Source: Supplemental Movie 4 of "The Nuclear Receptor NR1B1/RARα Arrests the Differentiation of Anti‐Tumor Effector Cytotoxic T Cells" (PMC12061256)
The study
The authors ask what the retinoic acid receptor RARα does in mouse cytotoxic (CD8) T cells facing tumours. They compare T cells from wild-type mice, mice lacking RARα in T cells (RARα-KO) and mice over-expressing it in T cells (RARα-TG).

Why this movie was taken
It is one of eight movies from a live-cell killing assay. Mouse tumour cells carrying human CD19 (B16 melanoma or MC38 colon carcinoma) were seeded in 96-well plates, and T cells with a chimeric antigen receptor against human CD19 were added at set ratios. The caption does not say which tumour line, T-cell genotype or ratio is shown here, or whether it is a control. Grey is the transmitted-light image (IncuCyte, 10x). The magenta overlay is probably the software mask for objects positive for a caspase-3/7 dye (apoptotic cells), with a 150 µm² size cut-off to exclude dead T cells. Single panel; 49 frames, clock 0 to 2 days, about 1 h apart. Scale bar 400 µm; field 1.75 x 1.29 mm.

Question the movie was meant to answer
How do the number and distribution of caspase-positive cells, and the tumour cell layer, change over time in this well?

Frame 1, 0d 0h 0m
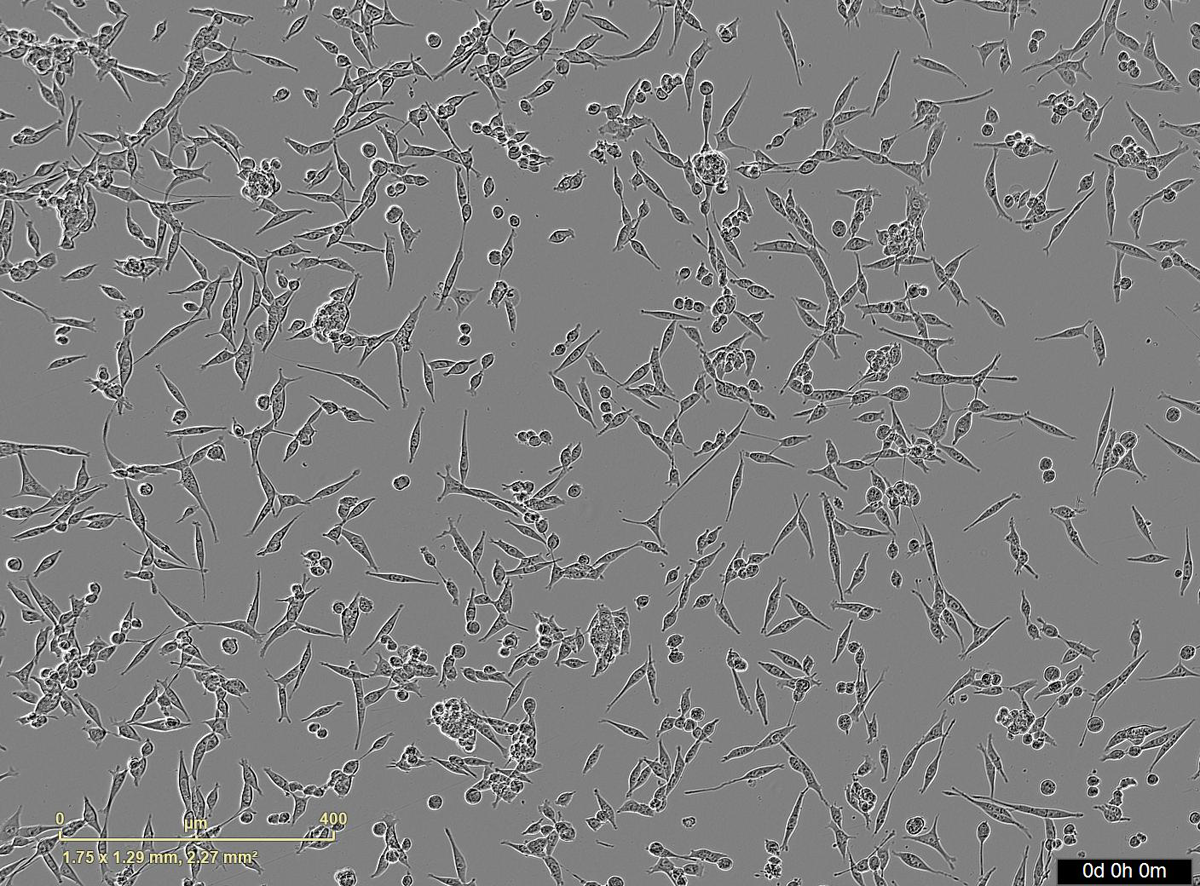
The tumour cells are attached and apparently healthy at the start, with no caspase-positive object marked anywhere in the field. Most are spindle-shaped or send out a few thin processes, so they are gripping the plastic. They form a loose, sub-confluent network with plenty of bare surface left to grow into. Rounded cells, single or in small groups, are tumour-cell sized and probably a mix of dividing and poorly spread cells. The denser granular clumps are probably piled-up cells, perhaps with debris. The spindle form would suit B16 melanoma, but shape alone cannot identify the line.

In this assay, a CAR T cell that binds human CD19 on a tumour cell should form a synapse and release perforin and granzymes. Granzyme B then activates caspases in the target, and caspase-3/7 cleaves the dye substrate, making the dying cell fluoresce. T cells can also kill through Fas ligand and cytokines. No population of small, T-cell-sized round cells is visible here, and the opening images of companion wells look the same, so this image was probably taken before the T cells went in. It therefore says nothing about the ratio.

The well starts as tumour cells alone, free to grow. The absent mask shows only that no object above the size cut-off is scored as apoptotic yet.

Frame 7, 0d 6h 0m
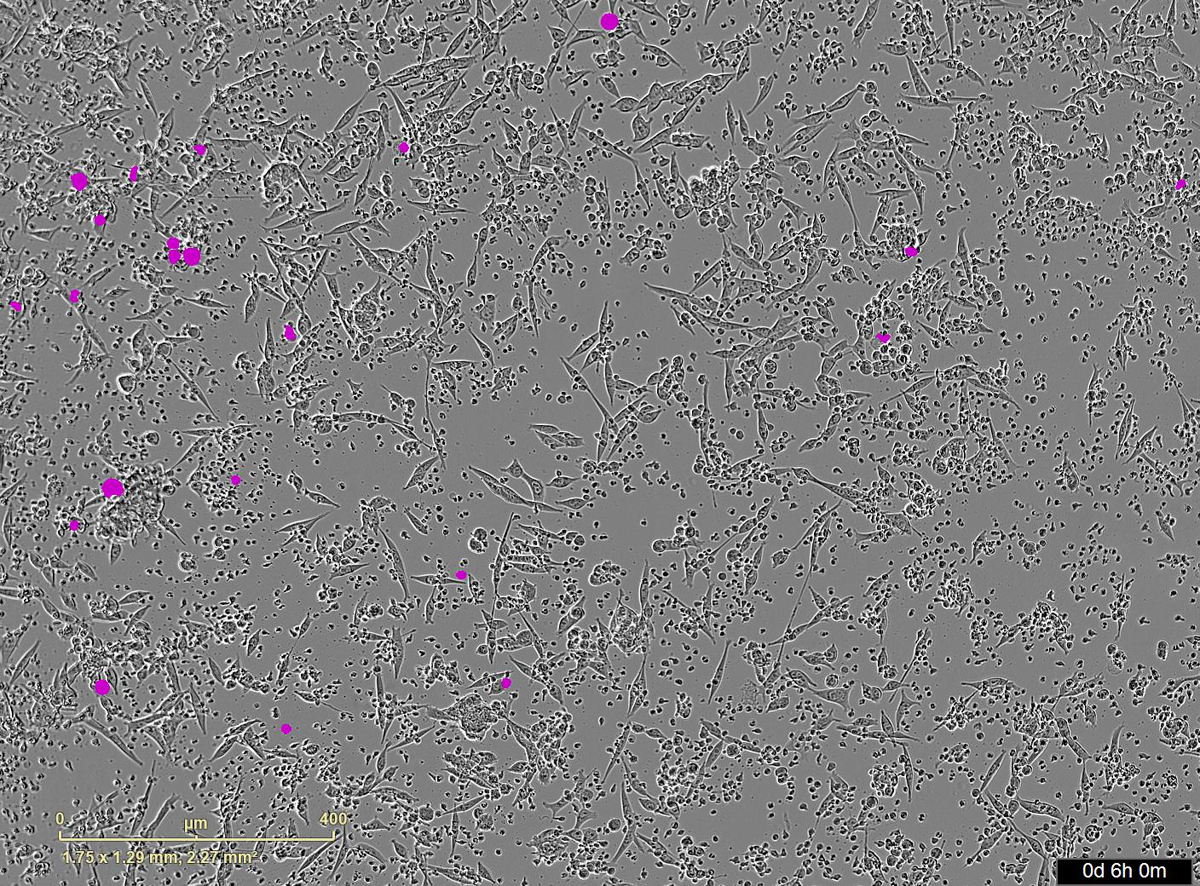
The T cells have arrived and tumour apoptosis is beginning, but slowly. By the first hour, thousands of small round cells, almost certainly the added T cells, lie among the tumour cells; a companion well lacks them. The opening frame therefore probably preceded their addition. The T cells start fairly evenly scattered and by 6 h are more clumped, many against tumour cells. CAR engagement would cause this, though activated T cells also stick to each other through LFA-1 and ICAM-1. A large granular clump also appears by 1 h on one side of the field, where only loose spindle cells lay before. It probably arrived or settled during T-cell addition.

Many tumour cells are shortened or rounded at 1 h and more spread again by 6 h. The well without T cells rounds up at 1 h too, so handling probably caused this rather than killing.

Caspase-positive objects stay at about five to eight through 3 h, then climb to roughly twenty by 5-6 h, mostly on one side of the field. The lag probably covers settling, target search and caspase activation; in other work most single T-cell contacts with B16 cells were sublethal and damage had to add up (PMC8410835). The larger marked objects are tumour-cell sized; the smallest, near the cut-off, could be shrunken tumour cells or clumped dying T cells. Killing has barely dented the layer.

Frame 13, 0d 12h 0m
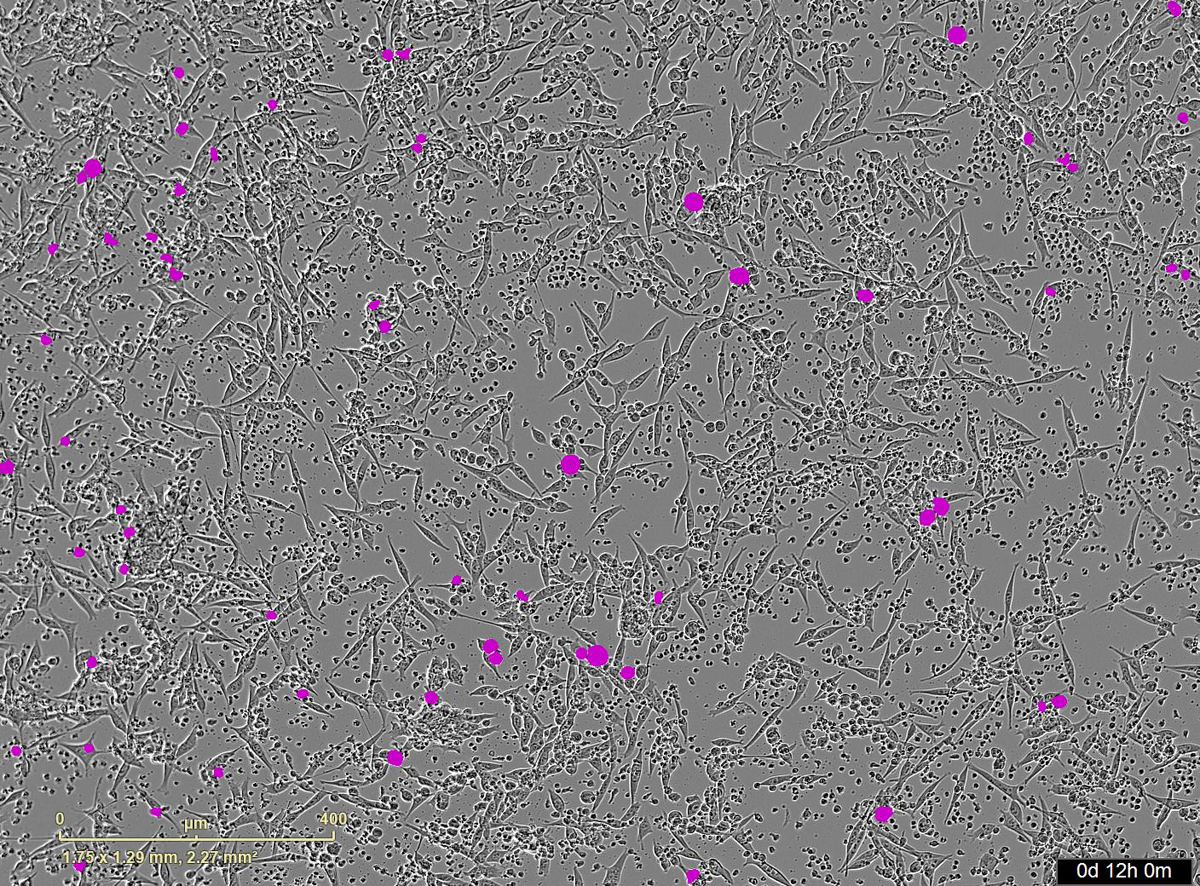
Killing continues, but tumour growth is outrunning it. Caspase-positive objects roughly double to nearly forty by 7 h, stay near that level through 9 h, then rise to about fifty to fifty-five by 11-12 h. The early hot spot on one side of the field loses prominence as apoptosis appears in the centre and on the opposite side, as expected if scattered T cells engage targets independently.

Meanwhile the surviving tumour cells cover more of the bare plastic with long spindles and aligned bundles. Division and spreading probably both contribute, since neither alone can be measured here. T cells remain about as numerous as at 6 h, so their supply is not obviously limiting; weak CAR triggering, low CD19, slow serial killing or non-CAR control T cells could be. A companion well without visible T cells has only about six marked objects at 12 h, so most death so far probably depends on the T cells, either as killers or as dying cells themselves.

Some marked cells disappear within an hour or two, while one large object persists from about 8 to 12 h. The count is therefore a standing population of dying cells, not total kills. Many objects are near the cut-off, so dead T-cell clumps may contribute.

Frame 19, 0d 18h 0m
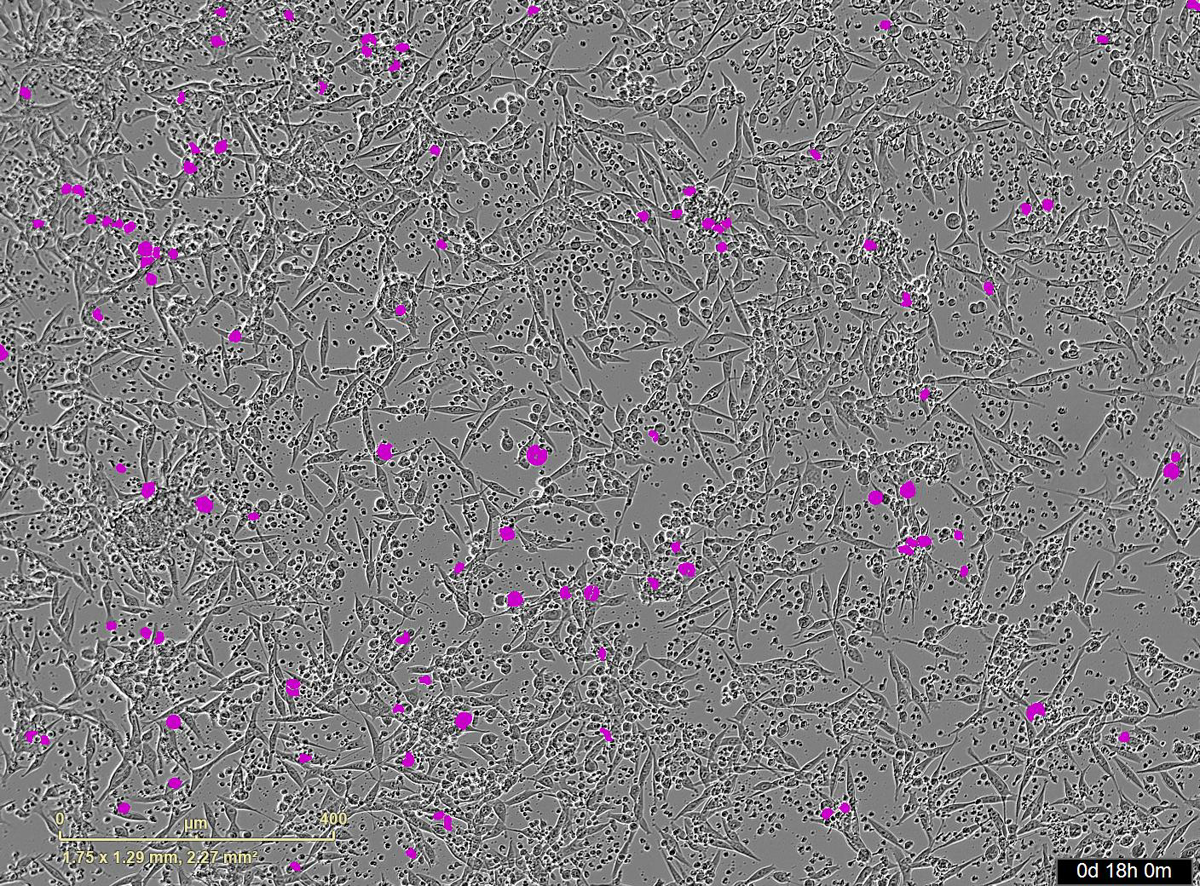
Apoptosis is speeding up, but killing still has not broken the tumour layer. Caspase-positive objects rise from about fifty-five to roughly 70-75 by 14-15 h, then to about ninety by 17 h, and level off near that at 18 h. Because marks keep turning over, a larger standing population suggests that more cells are entering death per hour, although slower clearance would also raise it. One large object near the centre stays marked for the whole interval, so some corpses linger.

Many new deaths occur in patches, notably within the original hot spot and beside clumps of round cells. This modifies my idea of independent killing: local T-cell gatherings, released cytokines or simply more targets could concentrate death. Small marks predominate, so dying T cells may still contribute.

Surviving spindle cells continue to fill gaps and no cleared zones open around the patches, so growth, spreading or migration probably replaces the losses.

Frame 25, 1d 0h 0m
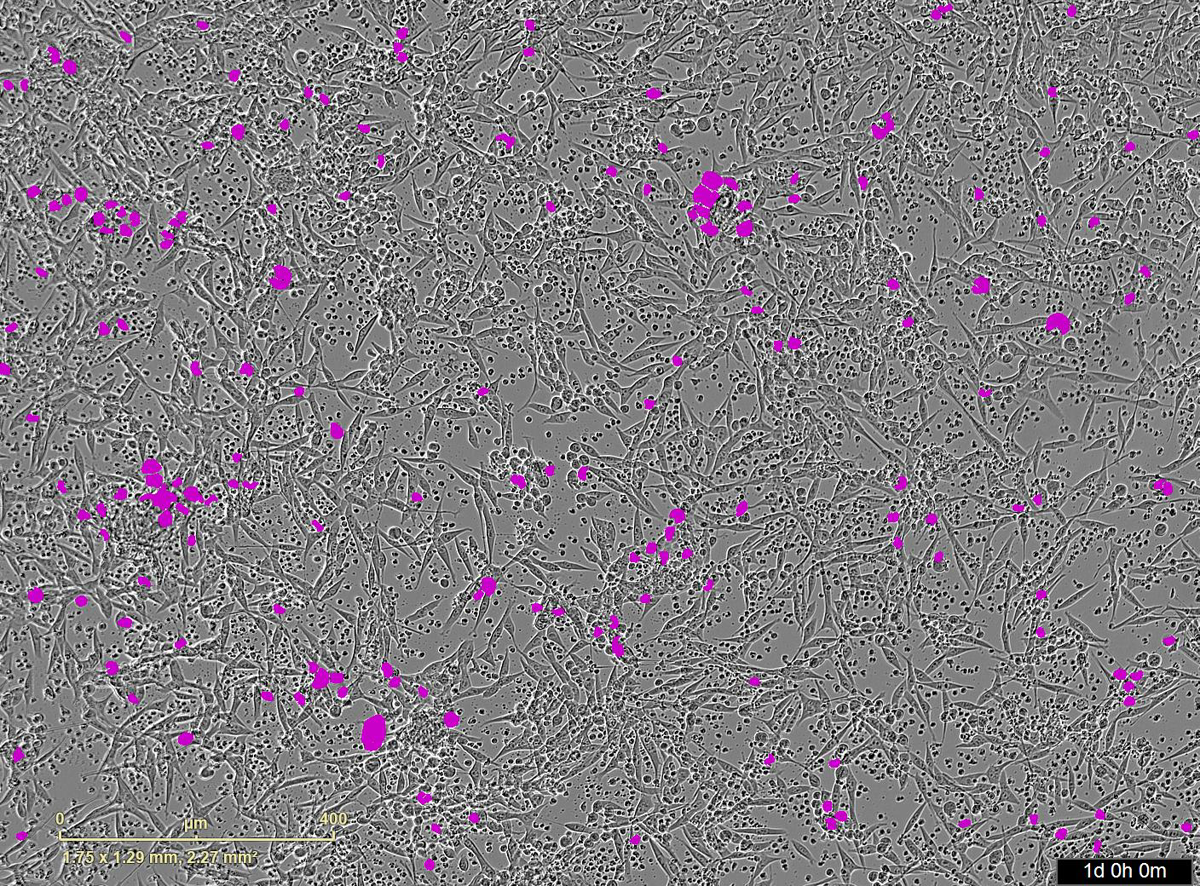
Apoptosis is still accelerating and is concentrating in multicellular clumps, yet the tumour layer keeps growing. Caspase-positive objects rise from about ninety to roughly 160 by 24 h, twice the hourly gain of the previous interval, with scattered deaths across the field. The central-right clump gains an expanding ring of marked cells, especially from 21-22 h, and the large granular clump on the opposite side follows from 22-24 h. Sustained T-cell contact and shared granzyme or cytokine exposure could explain this clustering, but crowding stress or T-cell death after activation could too. About six marks in ten are small, far more than in a companion well without visible T cells, so dying T cells or small fragments of killed tumour cells probably contribute.

The long-lived central corpse loses its mark by about 20 h, whereas another tumour-sized body stays marked throughout while drifting. Dead cells therefore leave the count at very different rates. An unusually large marked body present by 23 h may be a swollen corpse or several merged cells.

Around the clumps, spindle cells remain attached and fill more gaps, with no lasting clearing. Killing is therefore local, and the survivors still compensate.

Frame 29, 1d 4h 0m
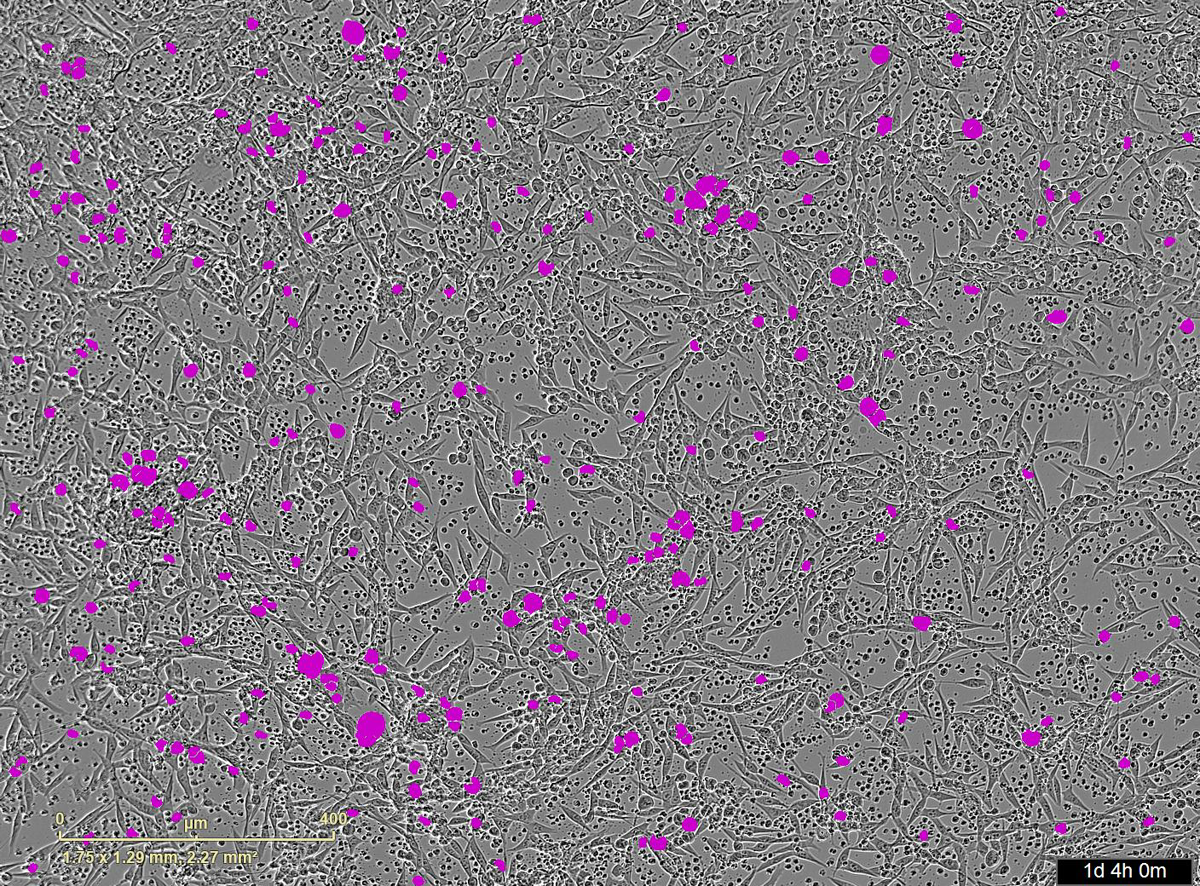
Apoptosis is still rising, and it is now spreading through the layer between the clumps rather than building mainly inside them. Caspase-positive objects increase from about 160 to roughly 240, with much of the gain in the last two hours. The central-right clump keeps a similar number of marked cells, while new deaths accumulate in the original hot spot, in the lower centre and along the side farthest from it. Clumps may be running short of live targets while T cells engage cells elsewhere, or soluble factors and crowding may be stressing the wider culture.

More tumour-sized, rounded bodies are marked, including several well away from the clumps, which strengthens the case that tumour cells are dying. The many small marks could still include T cells. The unusually large body stays marked and almost stationary, so clearance remains slow for some corpses.

Spindle cells remain attached, but the gaps no longer clearly shrink. A companion well without visible T cells also stops filling at about this time, so crowding or medium limits could contribute as much as killing. No zone has cleared.

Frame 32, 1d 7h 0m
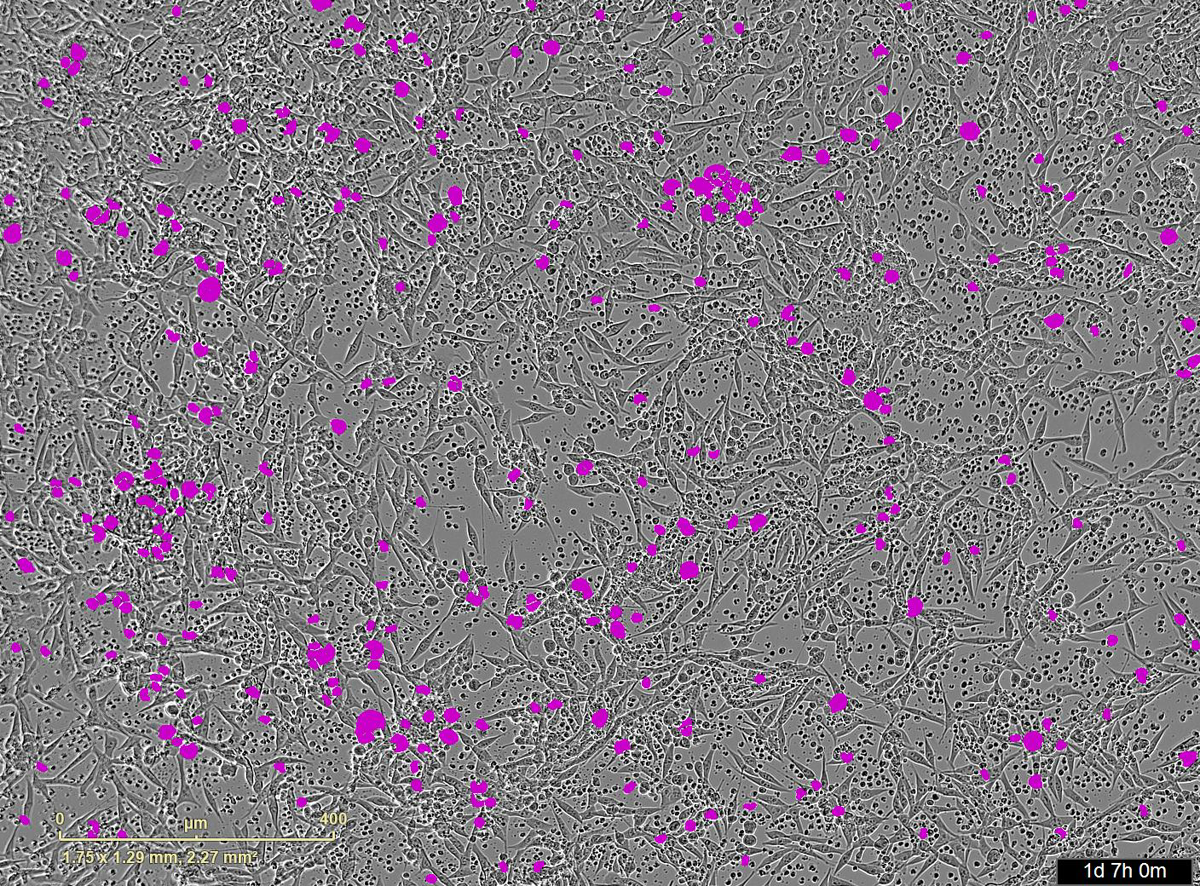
Apoptosis dips briefly and then rises again, both inside the clumps and between them: the standing population of caspase-positive objects goes from about 240 to roughly 265. In the large granular clump on the original hot-spot side, marked cells increase by about a third between 4 h and 6 h and then nearly hold. They first sit along one edge, then appear through the interior and along the far edge. The central-right clump gains marked cells mainly in the last hour, and more appear in the clump beside the unusually large, still-marked body. My suggestion that clumps were running short of live targets is therefore weaker.

Death moving through a clump would fit T cells working inward or killing neighbours in succession, but starvation in its crowded interior, or dying T cells trapped there, could look the same.

Between clumps, marks keep turning over and still show a net gain; most of the added marked area lies there. Spindle cells remain attached and the gaps neither close nor clearly widen, so replacement probably still roughly matches loss.

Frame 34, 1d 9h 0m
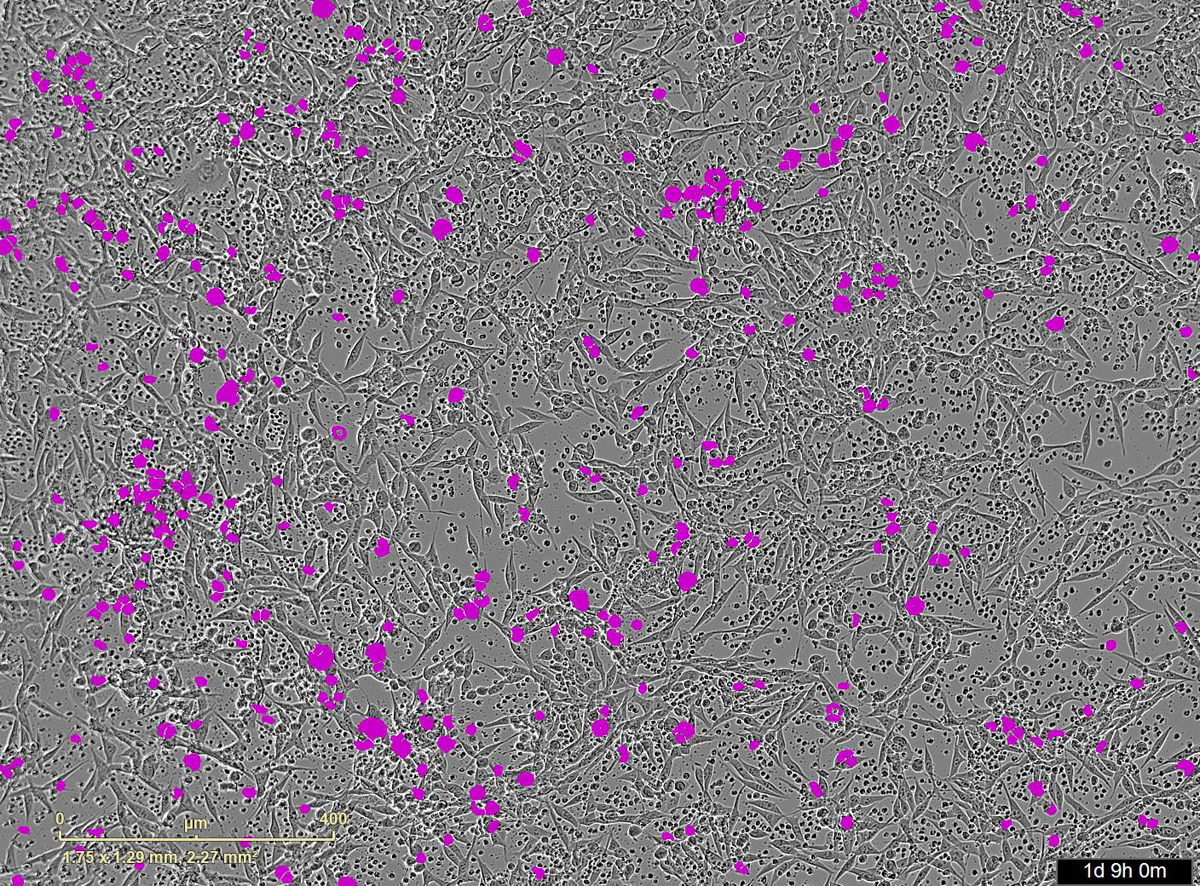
Apoptosis pauses for an hour and then resumes, while its local centres shift. Caspase-positive objects dip to about 250 at 8 h, then recover to roughly 270 by 9 h as individual marks also enlarge or merge. Entry into the marked population therefore still runs slightly ahead of loss. The clump in the original hot-spot region loses marked cells at 8 h and regains them by 9 h. That rapid turnover weakens my picture of death advancing steadily through it.

Fresh groups appear by 9 h in the far corner on the hot-spot side and below the central-right clump, among crowded round cells. T cells probably gathered on new targets there, although small, clustered marks could also be T cells dying after activation.

Several tumour-sized corpses persist, and the unusually large body remains marked. Two rounded bodies go from filled to ring-shaped marks, perhaps as their dye signal fades. Spindle cells stay attached between clumps and gaps persist, so the layer is neither collapsing nor closing.

